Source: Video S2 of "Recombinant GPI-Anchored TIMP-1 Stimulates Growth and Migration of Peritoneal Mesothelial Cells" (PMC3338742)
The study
The authors made a recombinant form of TIMP-1, an inhibitor of matrix metalloproteinases, carrying a GPI anchor intended to place it on the cell surface. They test what adding it does to cultured primary human mesothelial cells, isolated from omental tissue of surgical patients.

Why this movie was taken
It is the vehicle control of an in vitro wound assay, with no TIMP-1 protein added. Companion movies show medium alone, ordinary recombinant TIMP-1, and two doses of TIMP-1-GPI. Cells were grown in the two reservoirs of a silicone culture insert separated by a 500 µm wall; removing the insert leaves a cell-free gap (the "wound"). Single panel, greyscale, no fluorescent marker described. White lines are drawn near the two sides of the gap; the paper does not explain them. The printed clock (h:min:s) runs from 0:00:27 to 23:00:27. The methods give the imaging interval as both 7 and 10 min. Kept at 37°C with CO2. Scale bar 100 µm.

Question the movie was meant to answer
Under vehicle alone, what do the cells bordering the gap do over about a day, and how does the cell-free area change, if at all?

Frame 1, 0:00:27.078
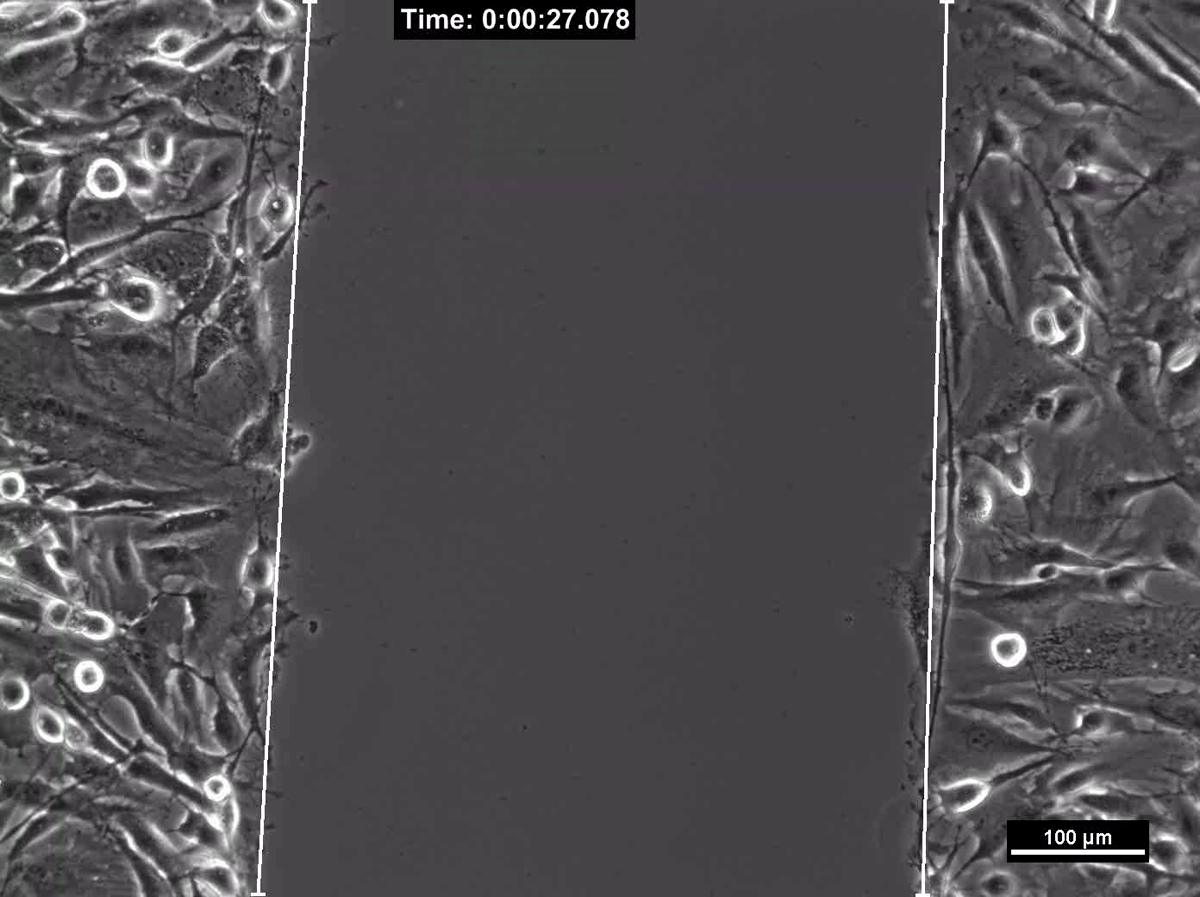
Mesothelial cells line the peritoneal cavity as a thin, slippery sheet, and here they face a bare surface they might recolonise. In other epithelial-like sheets, losing neighbours on one side lets edge cells extend actin-driven lamellipodia, grip the substrate through integrins and crawl into the space, while cells behind follow or divide. Metalloproteinases can assist by cutting matrix and adhesion proteins or releasing growth factors, which is why a TIMP-1 variant might alter repair. This vehicle control tests what the cells do without added TIMP-1. Because the insert wall kept cells out rather than scraping them off, the edge should carry little injury, so free space is probably the main cue.

At the start, the cells have barely entered the gap, which is about 480-500 µm wide between the lines, as the 500 µm wall predicts, and essentially empty. Both borders still follow the former wall, and one slender cell on the far side lies stretched along it. Only short, fine processes and a granular, flattened margin reach past the lines. Behind the borders, the population mixes spindle-shaped cells with broad, thin ones, rather than forming uniform cobblestones; the spindle shapes may reflect a partly mesenchymal state, common in cultured mesothelium. Scattered rounded, phase-bright cells could be dividing, dying or loosely attached; one frame cannot distinguish these.

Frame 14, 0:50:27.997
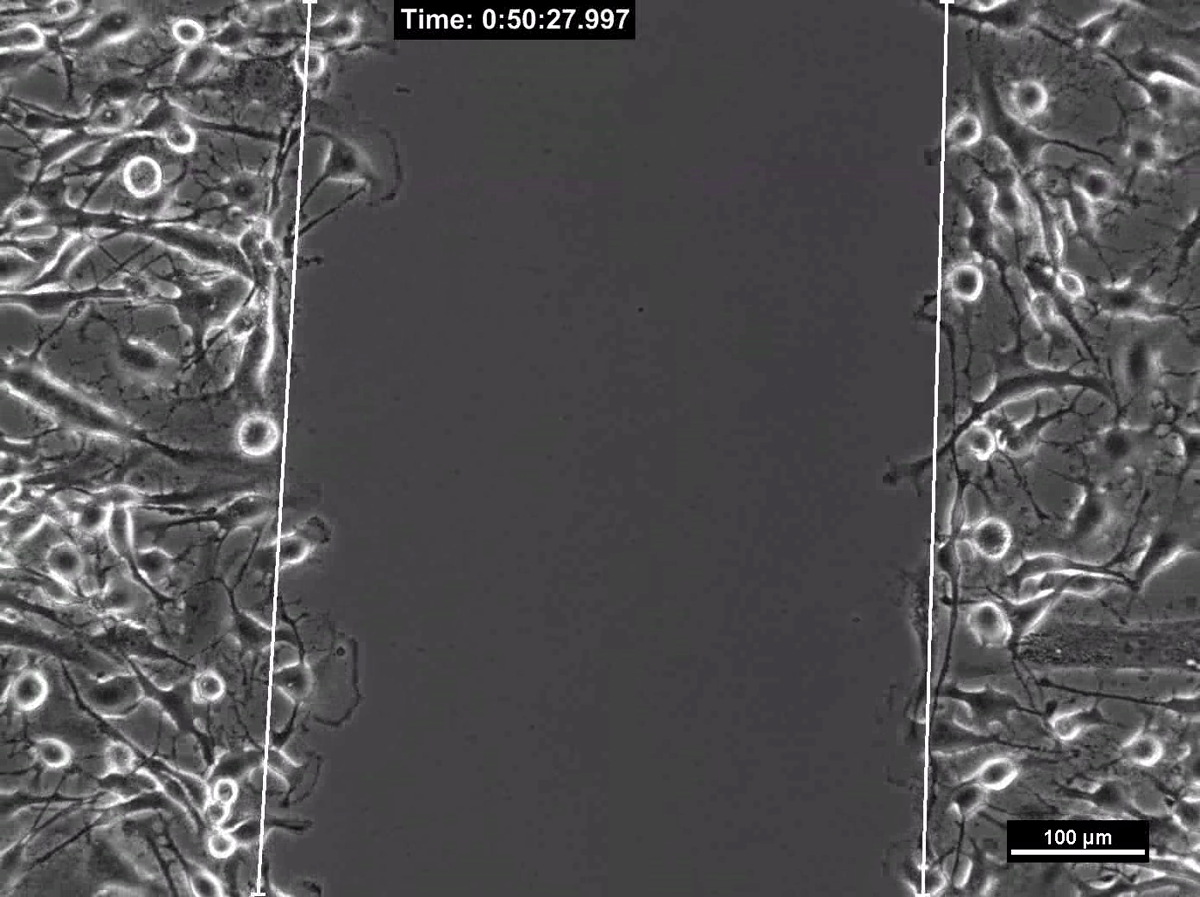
The edge cells have begun to enter the free space, but one by one rather than as a sheet. On the near side, by about 20 minutes, one cell pushes out a broad, thin fan, and its body then follows past the former wall. A second fan spreads lower down, and both now reach roughly 70-80 µm beyond the line. Such thin sheets with ruffled rims are typical of actin-driven lamellipodia. The far side lags, with mainly a narrow process and small flaps, so most of the gap remains bare.

Behind the borders, the cells pull in. Broad, thin cells narrow into bands, leaving open substrate crossed by fine, branched strands, probably retraction fibres still attached to it. More far-side cells round up. This probably reflects contraction and weakened adhesion after insert removal or the medium change, though no cause is visible. A near-edge cell rounded within 10 minutes and remains round without dividing, so mitosis and detachment both remain possible.

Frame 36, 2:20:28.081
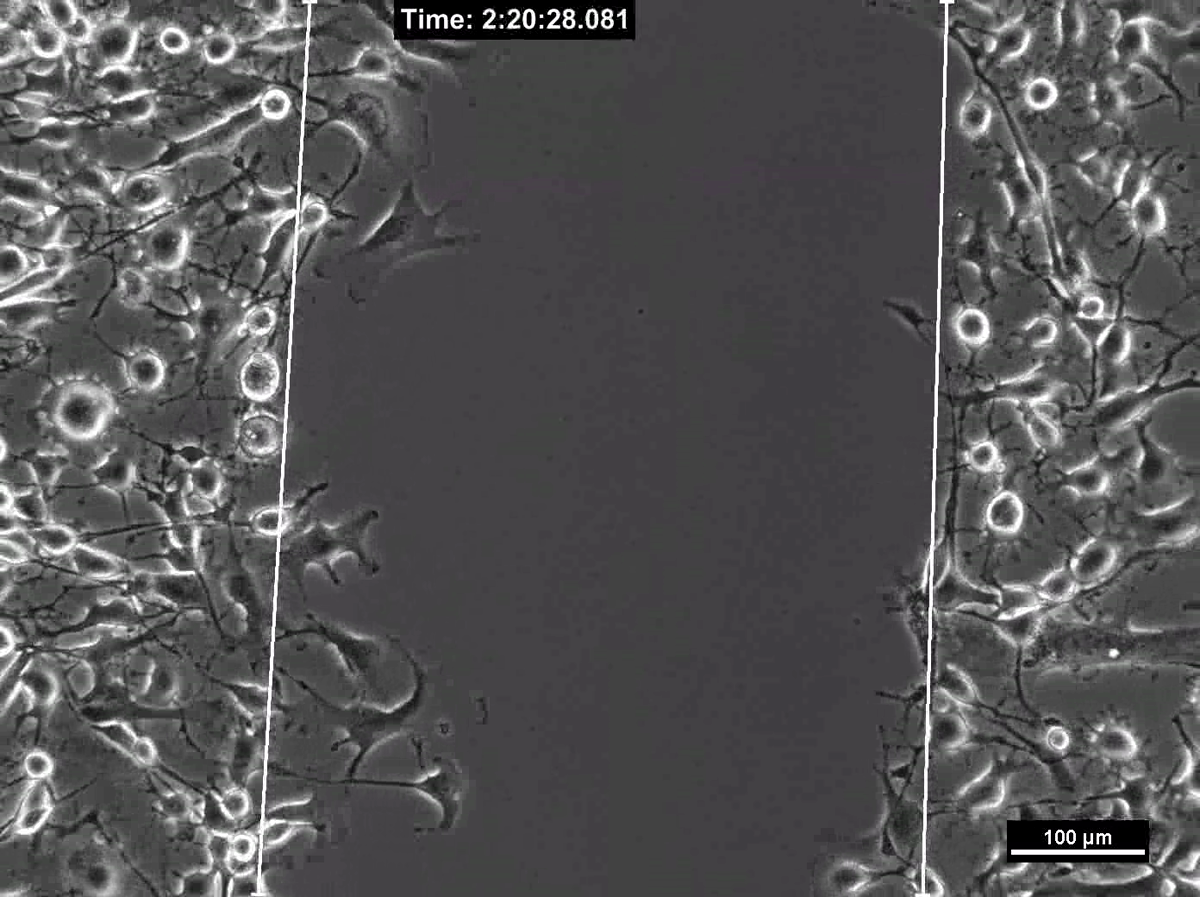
The near-edge cells are now migrating as individuals, mostly without carrying the sheet behind them. Their foremost edges lie roughly 140-150 µm past the former wall, about twice as far as 90 minutes ago, so the quickest advance about 45-50 µm/h. The first leader shows the crawling cycle: its rear comes free, its body narrows into a crescent behind a thin front, and by 2 hours it has turned to run along the border with a new lamellipodium. A spread cell follows it, and lower down another leader trails a long, thin tail, probably a rear that is slow to release. The far side still lags; its narrow process withdraws, although cells start to emerge at its lower end.

Rounding continues behind the border. One thick spindle cell shortens into a ball ringed by fine attached fibres within about 30 minutes. The earlier rounded near-edge cell has not divided; its bright halo fades and its interior turns granular, making death more likely than mitosis. No leaders emerge from that stretch.

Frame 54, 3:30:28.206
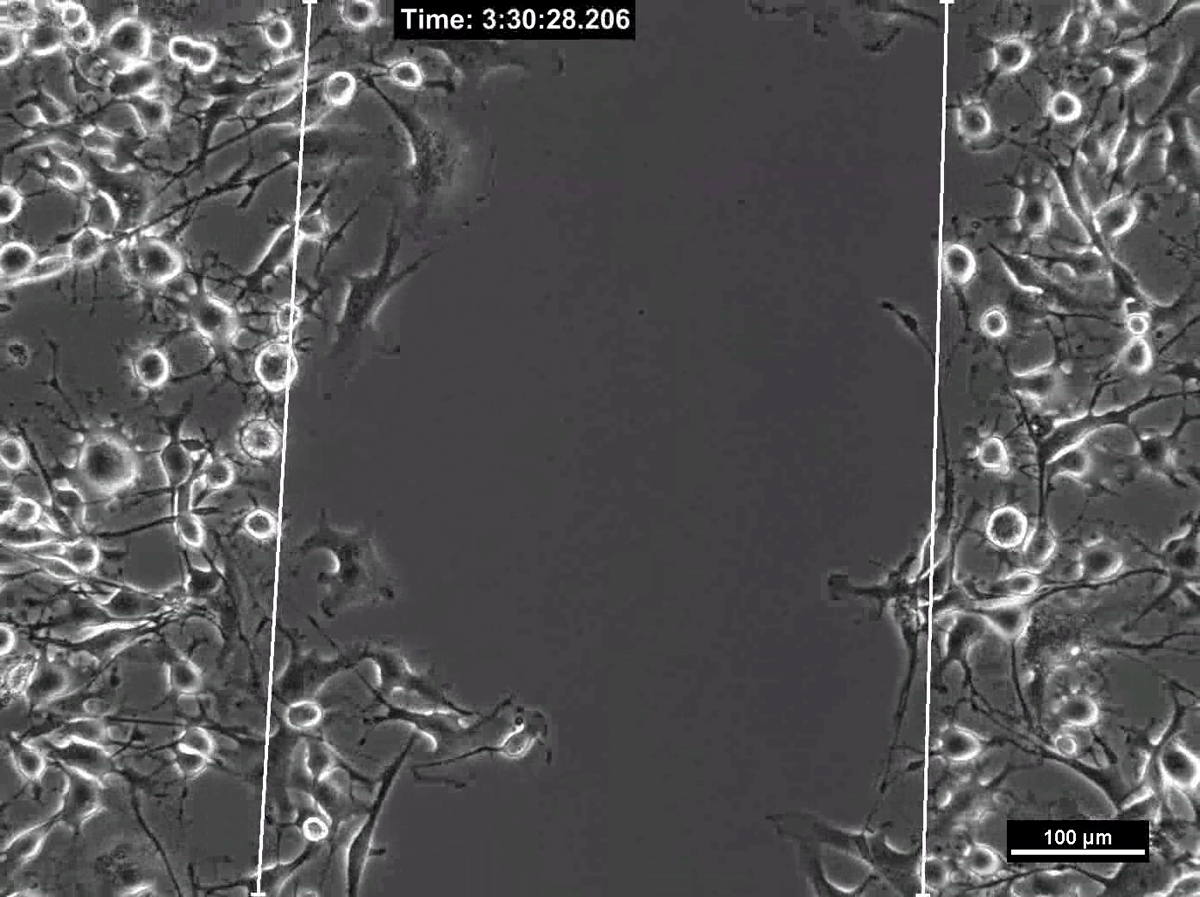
The edge cells keep crawling, but the advance now depends on small groups. On the lower near side, three or more neighbours come into contact and line up as a loose chain, and its tip, the former long-tailed leader, reaches about 200-210 µm past the former wall, still gaining roughly 50 µm/h. Contact may help hold their direction, whereas lone cells wander: one loses its link to the border and spreads with little net gain, and the first leader withdraws its gap-facing processes and extends along the border instead. The broad cell that had followed it gains about 45 µm behind a thin front.

The far side is catching up, sending out a stout process about 75-80 µm and a broad flap beyond 110 µm, while its slender border cell shifts inward.

One phase-bright round cell travels steadily about 50 µm into the gap, crawling or towed, so rounding need not mean death. The granular one remains undivided, its stretch still without leaders. Bare patches widen behind the near border, so cells redistribute rather than advance as a sheet.

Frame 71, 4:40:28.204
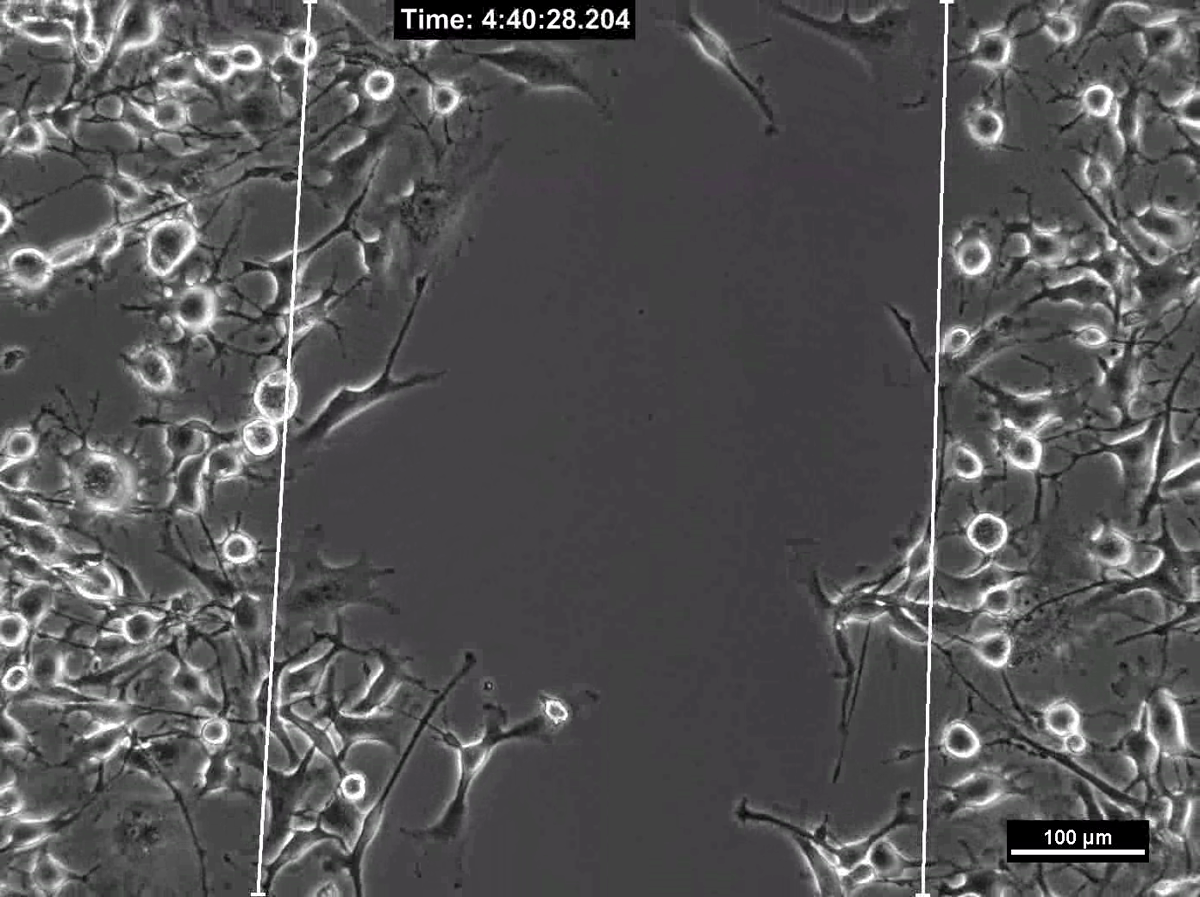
The edge cells still put out protrusions, but now much of the motion is sideways or reversed, so the near-side front stalls. The tip of the lower chain keeps a rounded lamella until about 4:00, then within 10 minutes it collapses to a small phase-bright knob, perhaps through lost adhesion. The cell behind it stretches in two directions and has largely separated from its followers, so contact has not sustained the earlier 50 µm/h. Several followers are filling the space behind. The lone spread cell drifts back to the border, and the cell running along it moves about 75 µm to flank the leaderless stretch.

On the far side, the stout process lengthens about 25 µm, then retracts by 4:40, while the lower flap narrows into a process reaching about 140 µm.

A spindle-shaped cell enters mid-gap from beyond the field with no visible link to either border. It comes within roughly 100 µm of a near-side cell advancing there, but the centre below stays bare.

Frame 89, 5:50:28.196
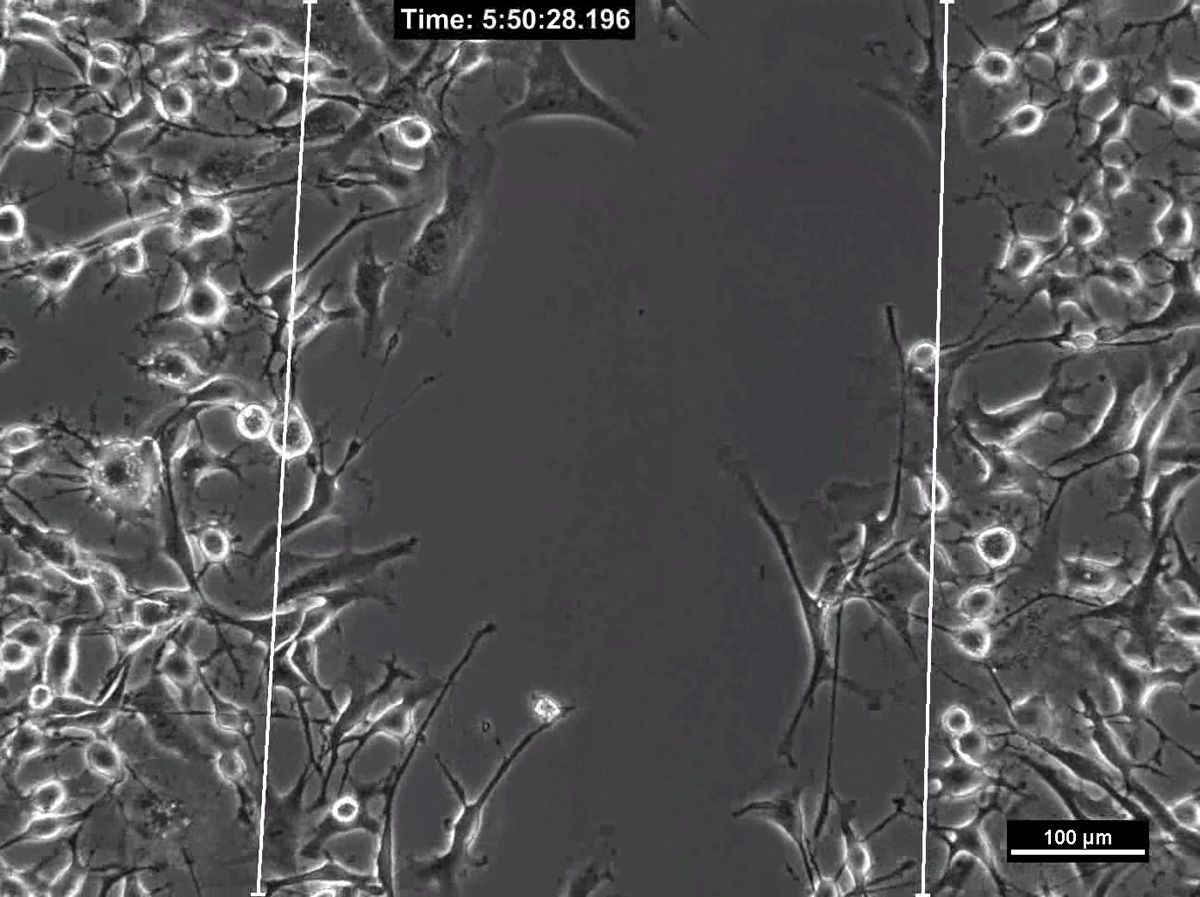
The border cells stay motile, but sustained advance has shifted to the far side. There a cell breaks out of a clump, flattens, and by 5:50 has stretched into a spindle over 200 µm long. Its upper tip moves from about 90 to 150-160 µm past the former wall, roughly 50 µm/h, yet it lies mostly along the border, so much of its growth does not close the gap.

On the near side, the collapsed chain tip makes a brief recovery: it sends a thin, flat process about 40 µm into the gap by 5:00, then pulls it back by 5:40 and shrinks to a bright, ragged body. A failed attempt to spread again suggests lasting damage rather than a pause. Its follower's body slides about 50 µm along the border, joined to it by a thinning process. The cell flanking the leaderless stretch also slides along the edge, trailing fine tails. The spread cell polarises toward the gap but gains only about 15-20 µm, while long spindles stretch in from behind it. The mid-gap spindle backs out of the field, so it was a wanderer, not a bridge. The centre remains bare.

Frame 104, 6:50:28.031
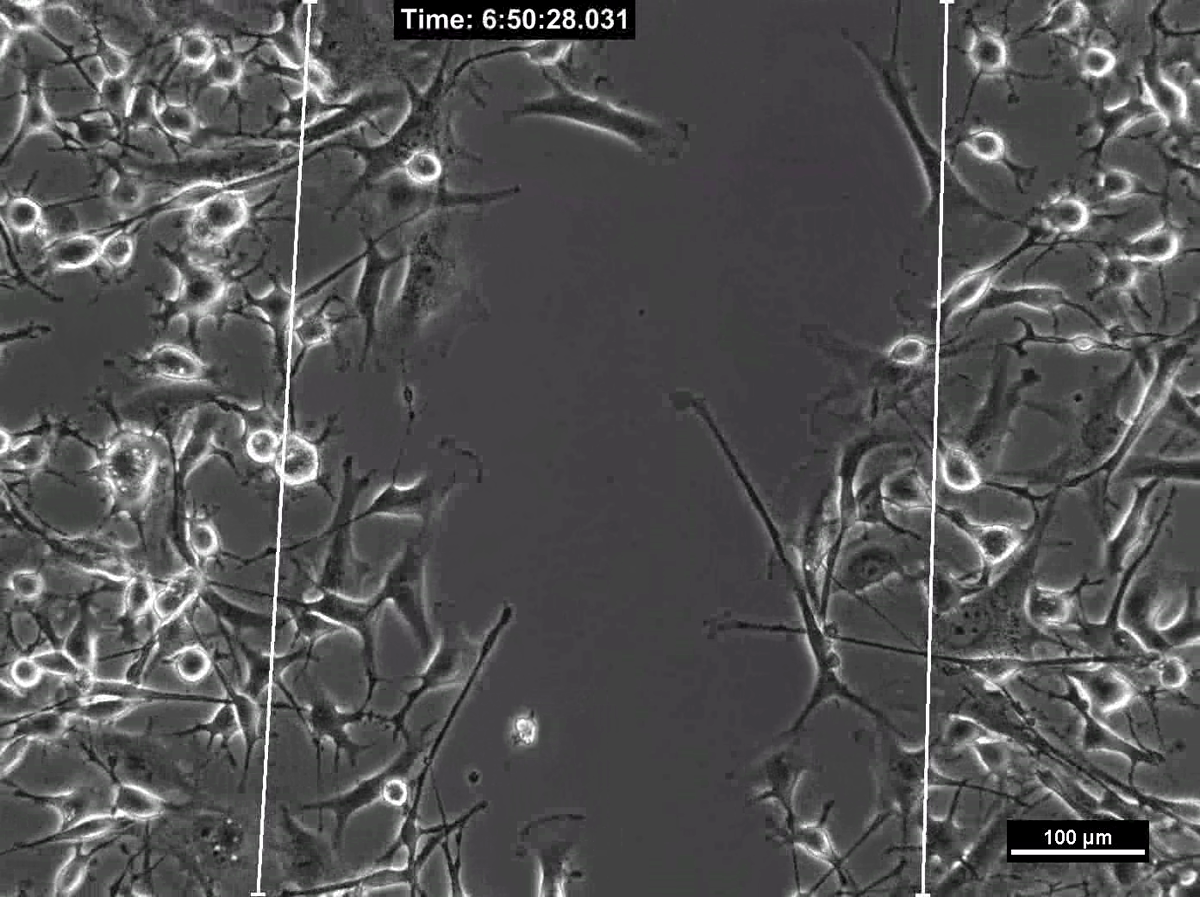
The edge cells now advance on both sides, partly by changing shape and partly by letting go of neighbours. On the near side just below the leaderless stretch, the cell that had trailed fine tails draws its body about 55-60 µm inward behind a new lamellipodium, which reaches roughly 140-150 µm past the former wall. Two cells below it first point into the gap, then pivot along the border, so spreading there brings little extra advance. Near the upper end, a triangular cell frees its rear, becomes a spindle and gains about 35 µm alone.

On the far side, the long spindle keeps its lower end anchored by a forked base while its tip extends 35-50 µm, and another very slender process threads past it from behind the border in about 30 minutes. Opposing protrusions now come within about 150 µm in places, but none meet and the surface between stays bare.

The granular chain tip loses its last link between 6:20 and 6:30 and does not respread, which strengthens the case for lasting damage.

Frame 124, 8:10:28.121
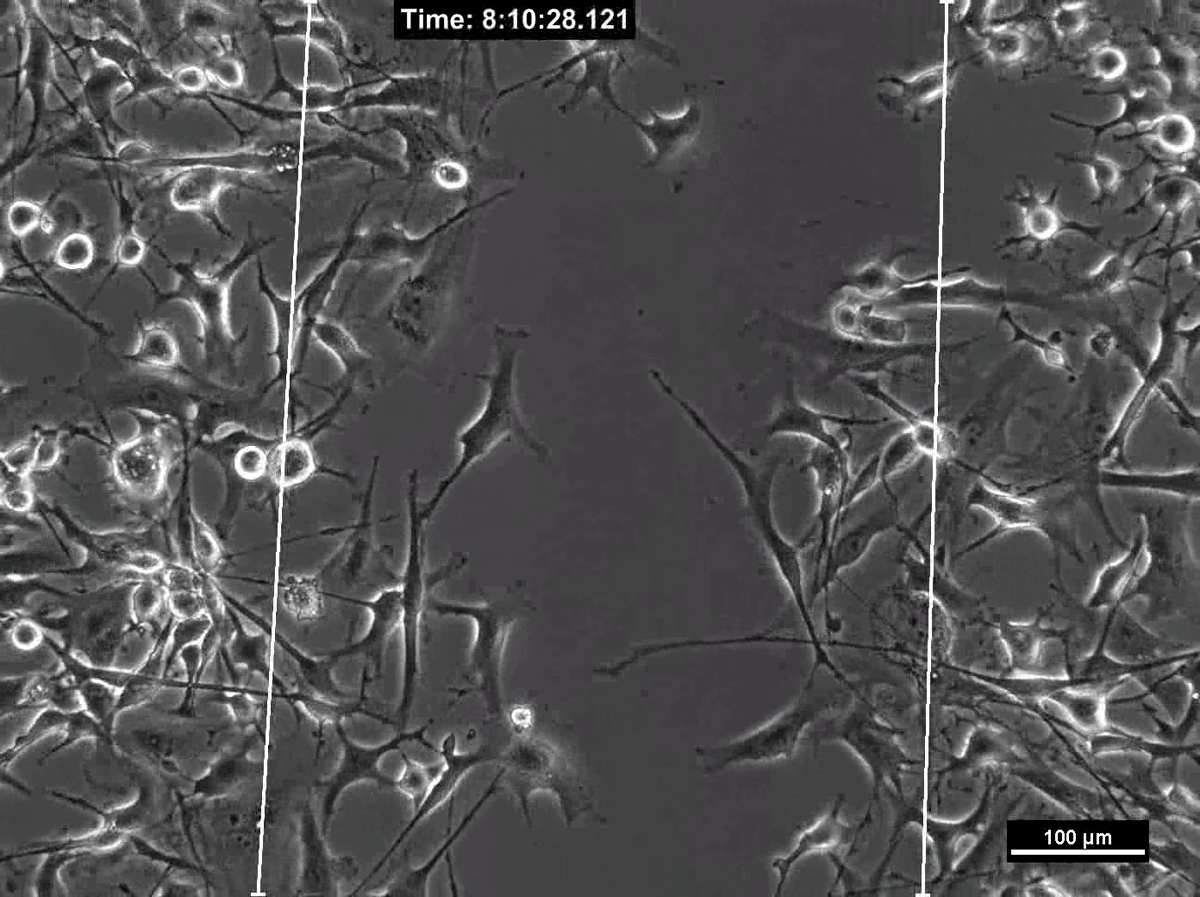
The edge cells narrow the gap mainly by stretching and relocating, and empty substrate still separates the two sides. The slender far-side process gains roughly 80 µm, about 60 µm/h, ending near 250 µm past the former wall and about 70 µm from the nearest near-side cells. Beside it, the long spindle's tip gains only about 20 µm while its thickened body shifts forward, probably carrying the nucleus into a process laid down earlier.

On the near side, the cell below the leaderless stretch moves along and outward with a trailing tail, now fronting that stretch without repopulating it. Lower down, a cell from beyond the field spreads in the gap and touches a border neighbour and the damaged chain tip, adding coverage from outside.

Progress is uneven: the upper far-side border cell shortens and slides into a cluster, leaving its former territory bare. Nearby, a phase-bright round cell flattens, then extends processes, so rounding can be reversible. On the near border it can also be fatal: between 8:00 and 8:10 a flat cell contracts into a ball covered in small blebs, the usual look of apoptosis. The cluster's paired round cells arise as neighbours converge, so they are not evidence of division.

